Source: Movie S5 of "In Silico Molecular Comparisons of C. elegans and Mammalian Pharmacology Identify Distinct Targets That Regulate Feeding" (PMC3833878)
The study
The authors take small molecules from an earlier C. elegans screen, predict their protein targets by computer from chemical similarity, and test whether the compounds and candidate target genes affect feeding. Worms feed by rhythmic contractions of a muscular pharynx (pumping), counted by eye at its posterior bulb.

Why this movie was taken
It is the vehicle control (0.1% DMSO, no compound) for a set of time-lapse recordings used to check the usual 10 s live counts against longer ones. Worms, apparently wild type (the caption gives no strain), were grown for 3 days from the first larval stage to gravid adults on agar with a lawn of E. coli OP-50. Bright-field, 120× magnification, acquired at a stated 20 images per second; no fluorescent marker. Single panel; the printed clock runs from 0 to about 62 s. Many of the file's frames are repeats. No scale bar. No structures are labelled.

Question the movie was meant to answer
How does the pharynx of an untreated adult pump over about a minute on food, and how regular is it?

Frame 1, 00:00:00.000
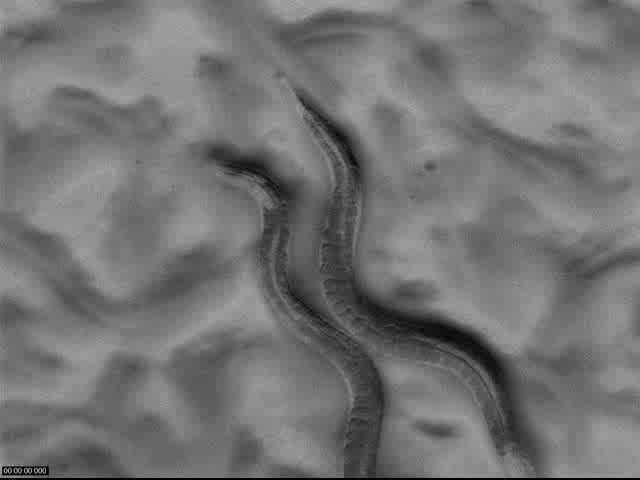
The system is the feeding pump of *C. elegans*, a tube of electrically coupled muscle in the head made up of corpus, isthmus and terminal (posterior) bulb. In each pump, corpus and terminal bulb contract almost together, opening the lumen to draw in bacteria while the bulb's grinder plates crush earlier catches; relaxation expels liquid and traps cells, and slower isthmus peristalsis carries food back. From other work, the muscle makes its own rhythm only while it receives tonic acetylcholine; cholinergic MC neurons drive fast pumping, glutamatergic M3 neurons shorten each contraction [PMC4791602], and serotonin signals food. On food, 200 to 300 pumps per minute is usual [PMC11427329]. Fresh clock-stamped images come only about every 0.1 s, so a cycle near four per second would get two or three. This vehicle control asks what rate and regularity an untreated worm sustains over a minute.

Now two worms lie against each other on the food lawn, their smooth S-bends reflecting alternating dorsal and ventral body-wall muscle contraction. One narrows to a fine point, probably its tail, which would put its head toward the opposite end, near the edge of the field. The other's blunter free end may be a head, with a pharynx inside, but I cannot resolve a grinder. Ladder-like contents at mid-body could be gonad or eggs. A single frame cannot show whether either worm is pumping.

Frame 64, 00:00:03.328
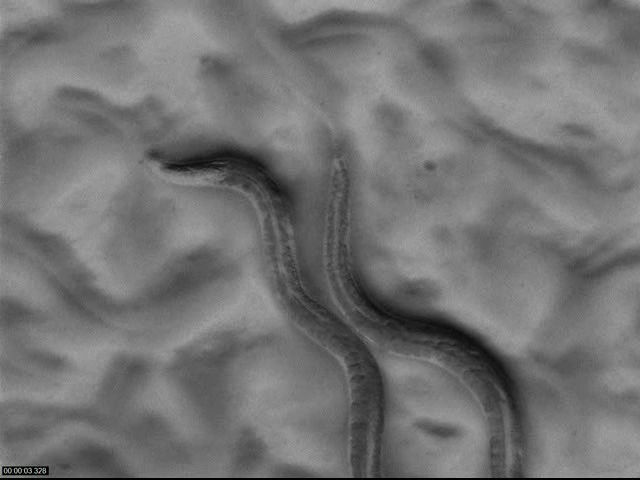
Both worms are crawling forward, in opposite directions, which supports the earlier head and tail calls. The left worm's blunt end leads onto fresh lawn, while its neighbour withdraws its pointed tail along its own bends, leaving a faint track as its front leaves the field. The curves stay nearly fixed on the agar while each body slides through them, so the bending waves must run from head to tail with little slip. In other work, B-type motor neurons drive this wave, each segment sensing the bend ahead of it.

The left worm's head curls to the same side three times, at about 0.6, 1.7 and 3.0 s, and straightens after each curl, while the bend behind it persists. These are probably exploratory head swings repeated about once a second, for which head and neck muscles have separate innervation.

The left worm's pharynx should lie within this swinging region, but I cannot resolve the grinder, so its pumping remains uncounted. Crawling alone neither proves nor excludes feeding.

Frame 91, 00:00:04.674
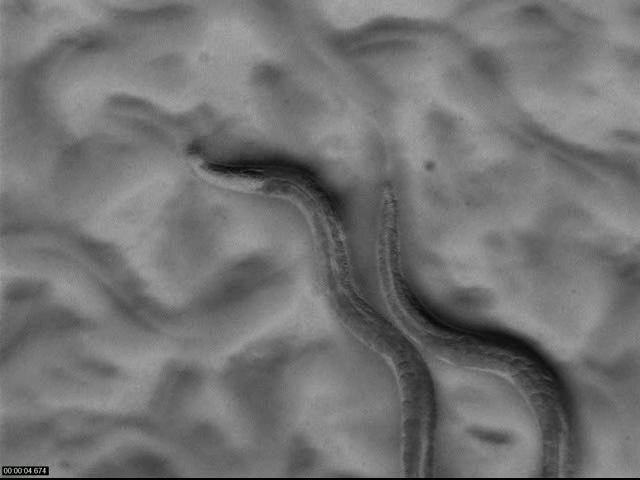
The left worm is still probing with its head while its body gains little ground, so the two motor outputs look partly separable here. The nose starts flexed to one side, straightens by about 4.1 s, hooks to the opposite side until about 4.5 s, and returns to the first side within roughly 0.2 s, while the bend behind it barely changes. Head motor neurons can steer the nose independently of the slower body wave, and this probably lets its sensory endings sample the lawn. Its neighbour slides on, its tail retreating farther down its own track. The field was recentred early on, so I judge progress against marks in the agar.

A paler anterior stretch, a little over two body widths long, gives way to a darker, granular body. This is probably the pharynx meeting the granule-rich intestine, which would place the terminal bulb just ahead of that boundary. I still cannot follow the grinder, so neither rate nor regularity can be read yet.

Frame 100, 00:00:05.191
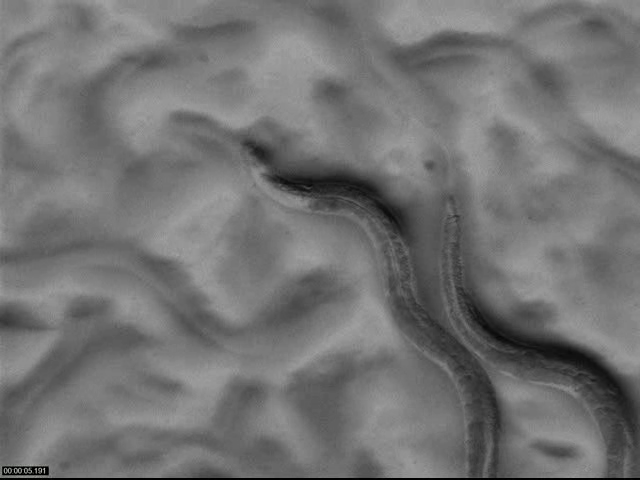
The left worm holds its head flexed to one side while its body creeps forward only a fraction of a body width in half a second. Most of the apparent movement is the field being recentred to follow the worm; against the lawn's surface relief, the nose advances slightly early in the interval and then nearly stops. The bend just behind the head keeps its shape, so head and neck muscles on the inner side are probably holding tension while the body wave advances slowly. In other work, sustained head bends like this steer the worm, with following segments inheriting the curve.

The neighbour's tail tip also hardly shifts against the lawn, so its withdrawal has slowed or paused.

At a typical fed rate, half a second would contain about two pumps. The pale stretch ahead of the granular intestine stays visible, but no grinder movement can be separated within it, so this neither shows pumping nor indicates a pause.

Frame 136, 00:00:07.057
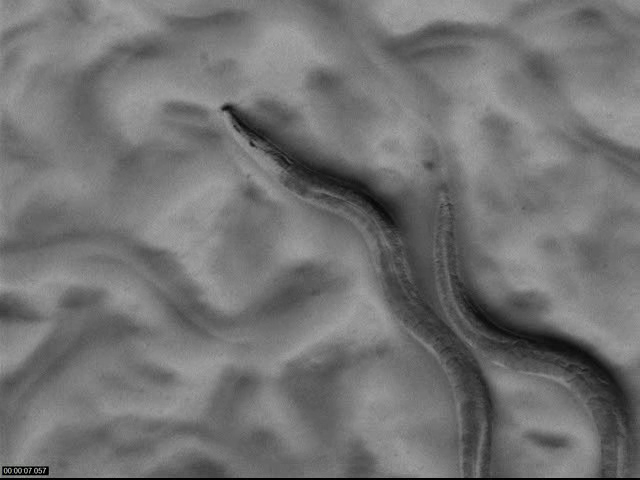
The left worm ends its held head bend and returns to probing, while its body advances only about one body width. Its nose tip swings to one side, flips to the other within about 0.4 s, returns by 6.4 s, then straightens and extends onto new lawn by 7.06 s. The bend farther back persists through these swings, so they are probably alternating bursts in opposing head muscles rather than the body wave. The curve just behind the head flattens instead of being passed back intact, weakening my suggestion that it was a sustained steering bend.

The neighbour's tail tip stays put against the lawn, supporting a pause. Fed worms commonly dwell this way, moving little while feeding, though two seconds cannot establish that state.

The pharynx now shows its first sign of pumping. A dark slit along the midline of the pale head, probably ingested material or gas in the corpus lumen, lies farther back and nearer the mouth in alternate images from 6.1 to 6.8 s. That is four to five cycles per second, close to the fastest these images can show, and too fast for the slower head swing to explain. From about 6.75 s a second dark piece lies farther back, as if carried toward the anterior bulb.

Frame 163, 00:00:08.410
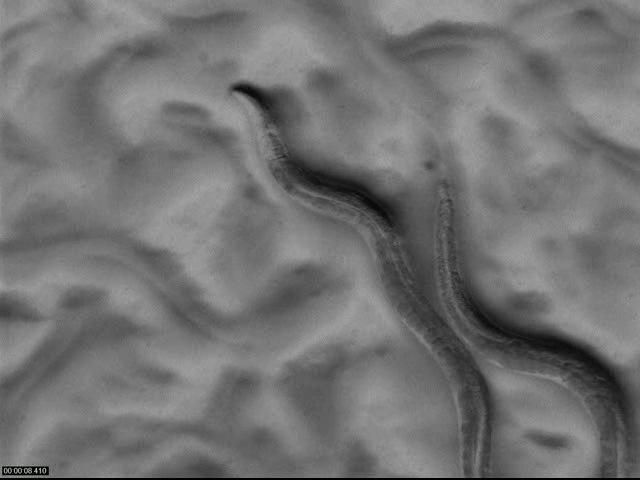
The left worm makes another full head swing, and this time part of the bend stays behind in its neck. Its nose curls to one side by about 7.5 s, straightens by 7.9 s, then flexes to the opposite side by 8.4 s, while the neck keeps the first curve, giving the front end a shallow S. That is what I would expect if a head bend is being handed back into the body wave, through stretch-sensing motor neurons in other work, unlike the previous swing, which flattened. Transverse lines appear in the neck at the border between the pale head and the granular body, where the pharynx should meet the intestine.

The body gains less than half its own width, so head bending still outpaces travel. The neighbour's tail tip hardly moves.

The dark piece that had moved back stays midway along the pale head, probably in the lumen of the anterior bulb, until about 7.7 s. Ahead of it the slit near the mouth keeps changing length from one image to the next, so pumping probably continues, but I cannot count strokes through this swing.

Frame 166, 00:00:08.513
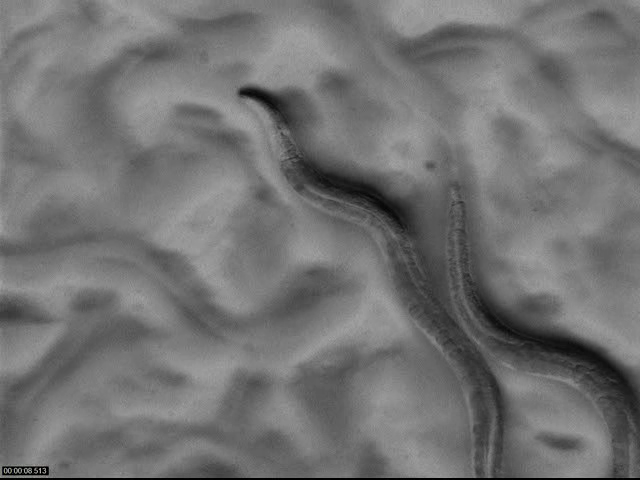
The left worm keeps the shallow S of its head and neck over this tenth of a second, so muscles along the front end are probably holding tension between swings. Measured against the lawn, since the whole field has been recentred, its nose moves only slightly and the neighbour's tail barely shifts.

A transverse line crosses nearly the whole neck, right where the pale stretch meets the granular body. It probably marks the junction of pharynx and intestine, with the terminal bulb just ahead, though a cuticle fold remains possible.

At a typical fed rate, this interval covers less than half a pump cycle, so it can show neither a stroke nor a pause.

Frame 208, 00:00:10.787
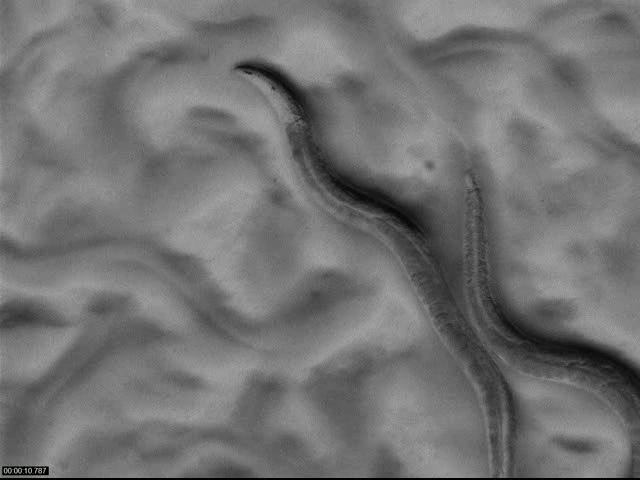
The left worm is now coupling head probing to steadier forward travel. Its nose swings across to the far side and points ahead by 9.3 s, curls back by about 10 s, straightens, then bends the same way again by 10.8 s. Through these swings its neck advances roughly one and a half body widths against the lawn, nearly all of it between 8.9 and 10.4 s, so the body wave is probably propelling it while head motor neurons keep adding faster bends.

The transverse line stays at the boundary of the pale head and granular body whichever way the head bends, which favours the pharynx–intestine junction over a cuticle fold.

The neighbour's tail tip backs up about half a body width after about 10 s, a small reversal, though contact with the advancing worm might drag it.

The pharynx is pumping as the worm travels. The patch just ahead of the junction, where the terminal bulb lies, changes texture about 4.4 times a second, while the intestine behind it does not. The dark slit in the corpus lumen lengthens and shortens in nearly every other image between 8.8 and 9.9 s. The true rate could be near 5.1 per second, because images come only about 9.6 times a second.

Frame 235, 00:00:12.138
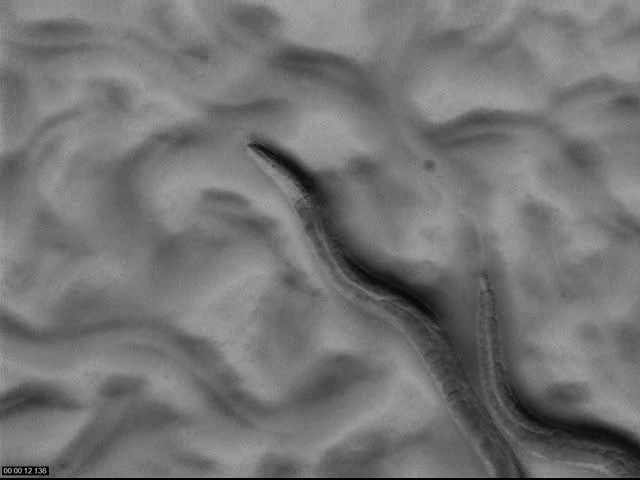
The left worm eases back from travel into slow probing, which fits the alternation between head sampling and brief forward bouts seen so far. Its curled nose unbends by about 11.2 s, with the tip flicking slightly to the opposite side, returns to a shallow bend by 11.4 s, and is nearly straight at 12.1 s. The bends behind the neck keep their form, and the neck gains only about a third of a body width against the lawn. Opposing head muscles are probably taking quick turns while the body wave slows or stalls.

The neighbour goes forward again: its tail tip withdraws about half a body width along its track, mostly after 11.6 s, so its backward movement was short-lived. Because the left worm barely advances meanwhile, this cannot settle whether that was a true reversal or drag by contact.

The line at the probable pharynx–intestine junction persists. Dark marks in the corpus and midway along the head still differ from image to image, and the bulb's texture varies at about four per second, only weakly above the rest of the neck. Pumping probably continues, but this stretch alone gives no firm rate.

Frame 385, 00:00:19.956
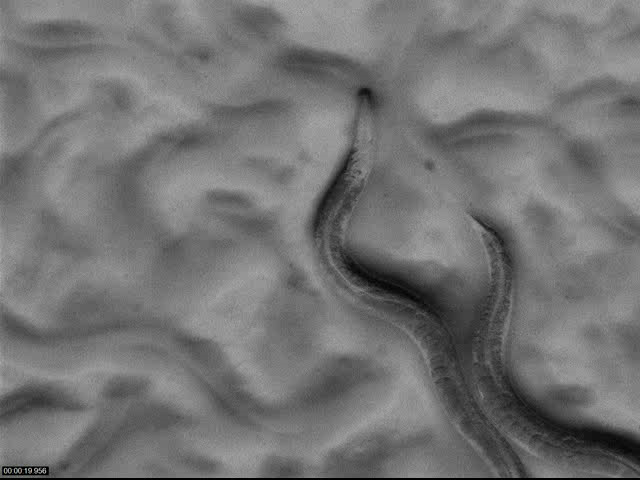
The left worm interrupts its forward probing with a short reversal, then sets off on a new heading. From about 13.1 to 15.4 s its nose and neck draw back toward the body; by 16 s its head is curled sharply to the opposite side. It then extends along that new line, nose leading, until the neck has become a deep, fixed bend by 20 s. In other work, a reversal switches drive from B-type to A-type motor neurons through interneurons such as AVA, and the following head bend sets the new course. I cannot see what triggered it.

The neighbour also backs up, by about one body width in 0.3 s from 15.5 s and again from about 18.1 s, its tail bending off its old track. The first step comes before the left worm clearly advances, favouring active reversal over drag.

The pharynx keeps taking in material through the turn. Dark slits form near the mouth at about 12.6, 15.3 and 16.6 s, and within about half a second a dark spot lies midway along the pale head, probably in the anterior bulb. This is the backward transport that pumping would produce, whether the contents are bacteria or gas, though the reversing, shaded neck gives no stroke count.

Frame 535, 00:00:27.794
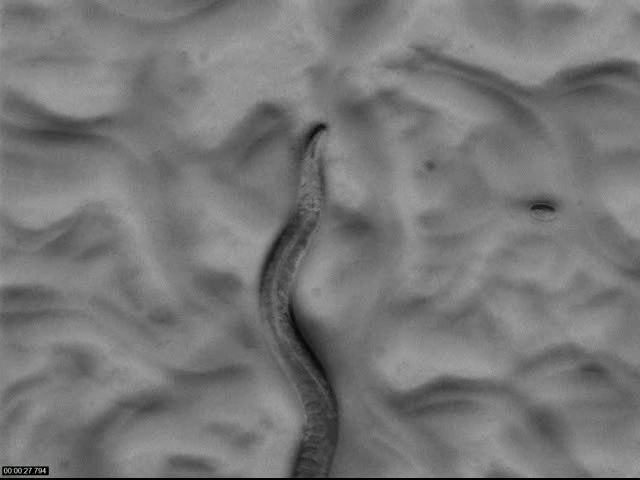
The left worm breaks into a sustained forward run, then settles back into slow probing. Its head curls sharply to one side by 21.2 s, and that curve then stays put on the lawn as the body slides through it, sitting well behind the neck by 22.6 s. The next, opposite bend is inherited the same way by 25.2 s. This strengthens my suggestion that head bends can seed the body wave, probably through B-type motor neurons sensing the bend ahead. The worm covers roughly six body widths by 25.2 s and another by 25.8 s, then less than one by 27.8 s while its nose keeps swinging.

The neighbour moves forward, backs up about two body widths between 22.6 and 23.9 s, then withdraws from view, leaving its track.

The terminal bulb now shows as a rounded, mottled patch just ahead of the junction line with the intestine, and it is working. From about 24.2 s, in the run and after it, the bulb's texture changes 4.3 to 4.5 times a second, as expected if its grinder turns with each pump. Images come about 9.6 times a second, so a true rate near 5.1 to 5.3 cannot be excluded, and single strokes cannot be timed.

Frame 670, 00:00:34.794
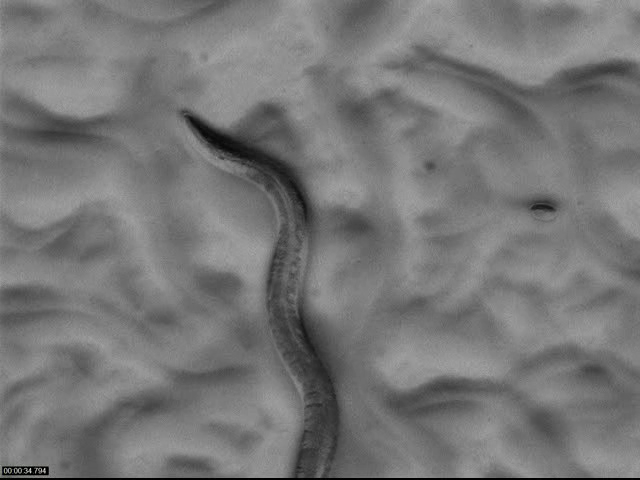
The left worm repeats its course-changing sequence: a reversal, a switch of head bend, then forward travel on a new heading. Its nose edges forward until about 28.9 s, then head and neck draw back about three body widths between 29.3 and 30.6 s. The head curls to the opposite side by 31.3 s; the neck then advances, slowly at first and faster after 32.5 s, with the head extending along the new line and the neck entering the bend it made. As before, this probably reflects a brief switch to A-type motor drive, then B-type drive following the redirected head. With the neighbour out of view, contact at the head is not needed as a trigger, so the reversal may be spontaneous or sensory.

The pharynx pumps before, during and after the reversal. Up to 29.7 s the rounded terminal bulb visibly changes its inner pattern between images, and around the turn (30 to 33 s) it does so about 4.3 times a second. A dark slit near the mouth at 28.3 s alternates between shorter and longer, then by 29.1 s its contents lie midway along the head, probably in the anterior bulb. New slits at 31.3 s repeat this. Such stepwise backward transport is what pumping does with swallowed material, so the slits are not just head rotation.

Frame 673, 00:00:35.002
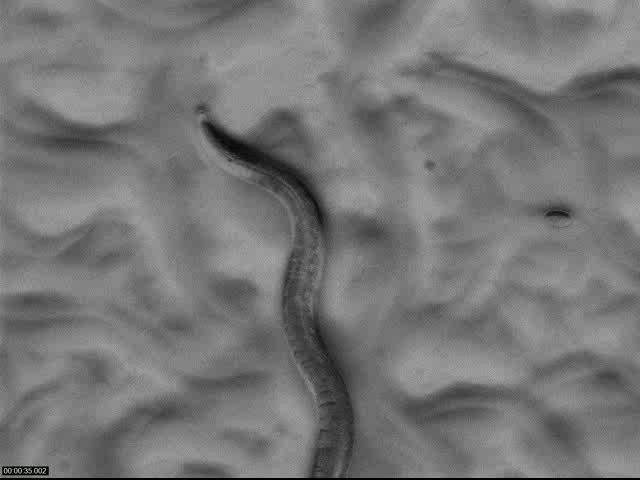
The left worm starts a new nose flexion while its body continues along the course set by the last turn. Over this fifth of a second, the nose tip swings away from the head's heading, opposite to the neck bend behind it, and gains about a quarter of a body width on the lawn. The neck and mid-body bends stay almost fixed against the agar, so the body wave is probably moving slowly while head muscles make this quick flick.

Short transverse lines sit along the inner edge of the mid-body bend and now appear farther toward the head too. They are probably cuticle folds where muscle on that side is shortened and more of the body is entering the curve, although changing focus could also reveal them.

This interval spans about one pump at a typical fed rate. The terminal bulb lies in the shaded, bending neck, where I cannot resolve a grinder stroke, so it supplies neither a count nor evidence of a pause.

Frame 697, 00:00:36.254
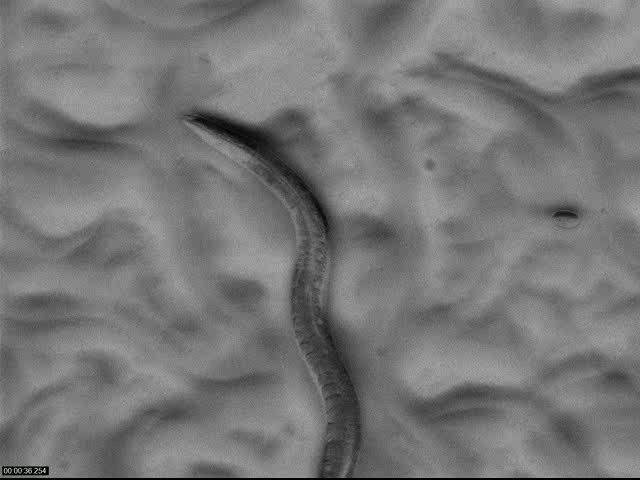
The left worm reverses its nose flexion and straightens its front end, so this bend is erased rather than handed back into the body wave. The nose bends a little farther by 35.2 s, flips across within about 0.2 s, curls gently in the same sense as the neck bend by 35.6 s, holds that for about 0.2 s, then straightens by 36.25 s. The shallow S becomes one broad curve, and the head leaves a faint groove on the lawn beside it, showing that it swept sideways. Opposing head muscles probably exchanged activity quickly, inhibiting one side as the other contracted.

Against the lawn, the neck advances by only about half a body width and the deeper bends stay in place, so the worm is again probing more than travelling.

About five pumps would fit here at a typical fed rate. The pale head still ends at the probable pharynx–intestine junction, but I cannot follow a grinder stroke ahead of it, so rhythm remains unread.

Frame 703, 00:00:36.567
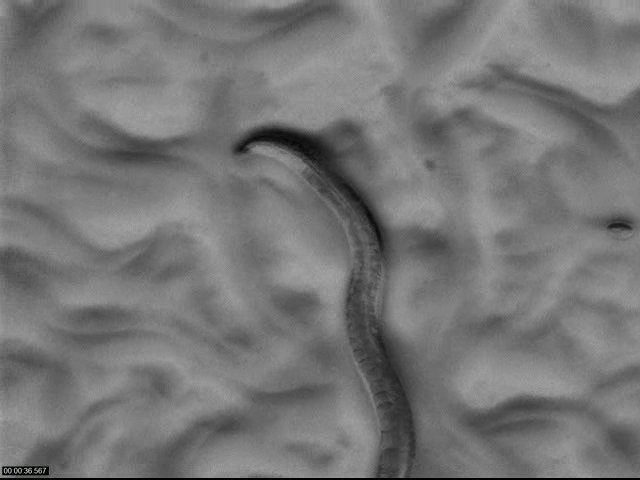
The left worm curls its nose again, toward the inner side of the neck bend, so the straightening I just described was a brief pause between flexions. The curl builds steadily over 0.3 s, from a slight dip of the tip to a small hook, and carries the nose sideways by about half a body width on the lawn. The neck and body bends stay almost fixed there, and the probable pharynx–intestine junction hardly moves, so only the muscles of the head are visibly shortening. In other work, nerve-ring motor neurons such as RMD and SMD drive these fast flexions, which probably sweep the sensory endings across the food.

About one pump would fit here at a typical fed rate, but in this shaded posture I cannot resolve the grinder, and two or three images per cycle would make even a visible stroke hard to time.

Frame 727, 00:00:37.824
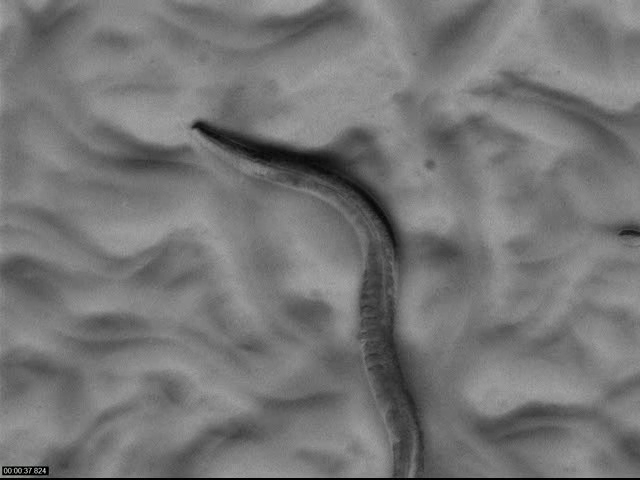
The left worm undoes its nose hook and swings its head to the opposite side, then resumes a slow forward push. The hook loosens within 0.2 s and the head is nearly straight by 37.2 s. The nose then lifts away from the inner side of the neck bend, making the front end a shallow S by 37.8 s. Head muscles on one side probably relax as the opposing muscles shorten, an alternation that motor neurons linked by cross-inhibition could produce.

The neck bend stays nearly fixed on the lawn while the probable pharynx–intestine junction moves forward about one body width, mostly after 37.2 s. The body is therefore sliding through its bend, so the worm is adding travel to the probing. The hook itself was erased rather than passed back; whether the new opposite bend will join the body wave is not yet clear.

About five pumps would fit here at a typical fed rate, but mottling ahead of the junction shifts with the head and shows no readable grinder stroke.

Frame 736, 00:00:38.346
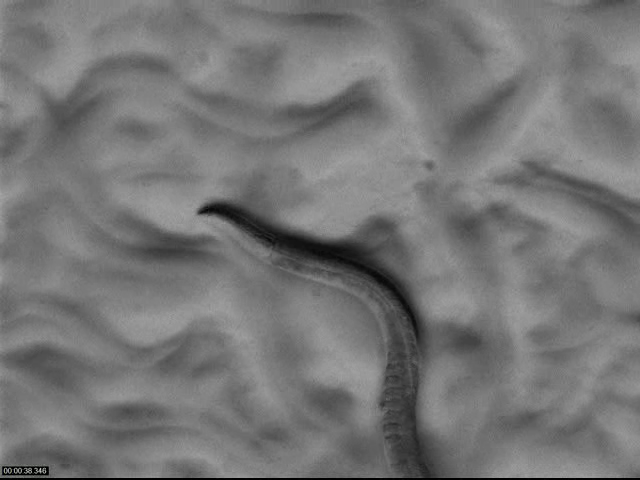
The left worm starts its next head swing before the previous bend is gone, and this time the earlier bend stays in the body. The head flexes farther away from the inner side of the neck bend until about 38.1 s, then its tip turns back the other way and hooks by 38.35 s. Just behind the tip, the first flexion persists near the probable pharynx–intestine junction, so the front end now carries three alternating curves. This begins to answer the question I left open: the bend is probably entering the body wave, unlike the erased hook, though half a second cannot show how far it will travel.

Against the lawn, the junction advances roughly half a body width while the neck bend stays put, so slow forward sliding continues beneath the faster head movement.

The transverse line at the junction sharpens again, consistent with the terminal bulb lying just ahead of it. About two pumps would fit here at a typical fed rate, but I cannot resolve a grinder stroke.

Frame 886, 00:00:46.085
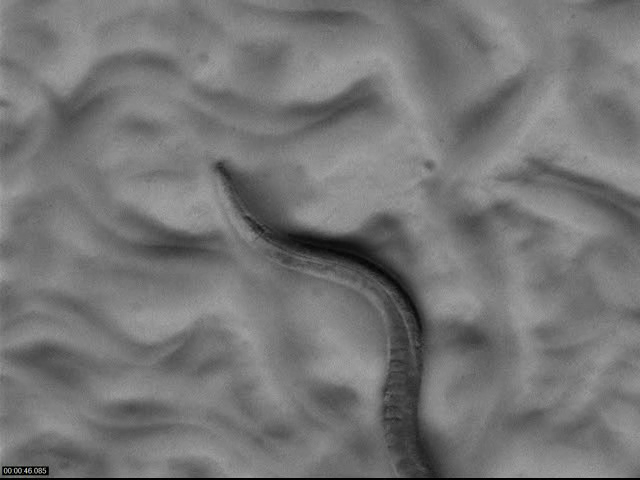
The left worm spends these eight seconds almost in place, casting its head from side to side about once a second before settling into a bend to one side. The nose hooks toward the inner side of the neck bend at about 38.4, 39.6, 40.6 and 41.7 s and swings away between hooks, so each hook is erased. From about 42.3 s it stays mostly on the outer side, curling sharply there at 42.5 and 44 s. The earlier flexion near the pharynx–intestine junction deepens rather than travelling back, leaving it unproven that it joined the body wave. Head muscles are probably alternating quickly while the body wave is nearly stalled.

The junction edges forward about a body width by 45 s, half of it in the last second or so, then slips back about a quarter of that by 46.1 s along with the nose. This is probably the start of a reversal, or the head relaxing its reach. Such lingering on food fits dwelling.

The pharynx still pumps: between about 41.7 and 44.7 s the patch just ahead of the junction changes texture about 4.5 times a second, at the limit of these images. A dark spot moves back along the head from 42.8 to 43.8 s, probably swallowed material.

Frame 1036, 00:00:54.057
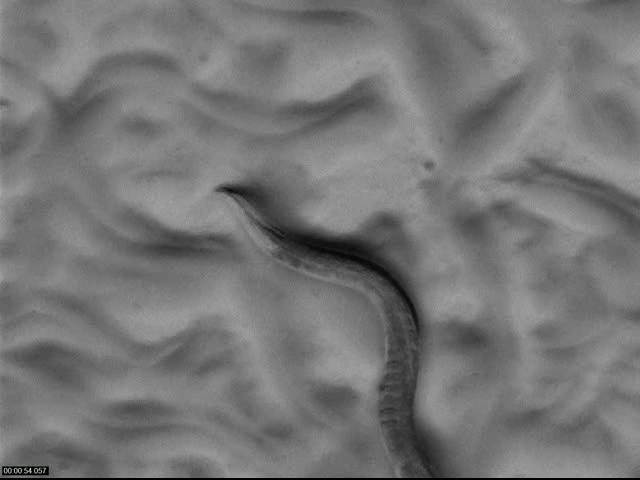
The worm makes a clear reversal, waits, then pushes forward again on nearly its old heading. The slight slip back at 46.1 s was therefore probably the start of this reversal rather than the head relaxing its reach. The probable pharynx–intestine junction draws back nearly two body widths by 48.8 s and about two by 50 s. Forward travel then recovers most of the lost ground by 54.1 s, restoring the shallow S. Throughout, even in the wait, the nose keeps casting about once a second, with inner hooks at about 46.8, 47.5, 48.7, 49.9, 51.1, 52.6 and 54 s. So head motor output continues whichever way the body moves. Brief A-type drive giving way to B-type drive could explain the body's movement, but unlike the earlier reversals it does not redirect the worm, so it fits dwelling better than a turn.

The mid-body ladder stays near its bend while the body slides back, favouring folding over eggs.

Dark slits near the mouth and a spot midway along the head recur from about 46.9 to 49 s, consistent with swallowed material in the corpus and anterior bulb. The bulb itself lies in shade, and I find no rhythm there that stands out from the rest of the neck, so the rate is unread here.

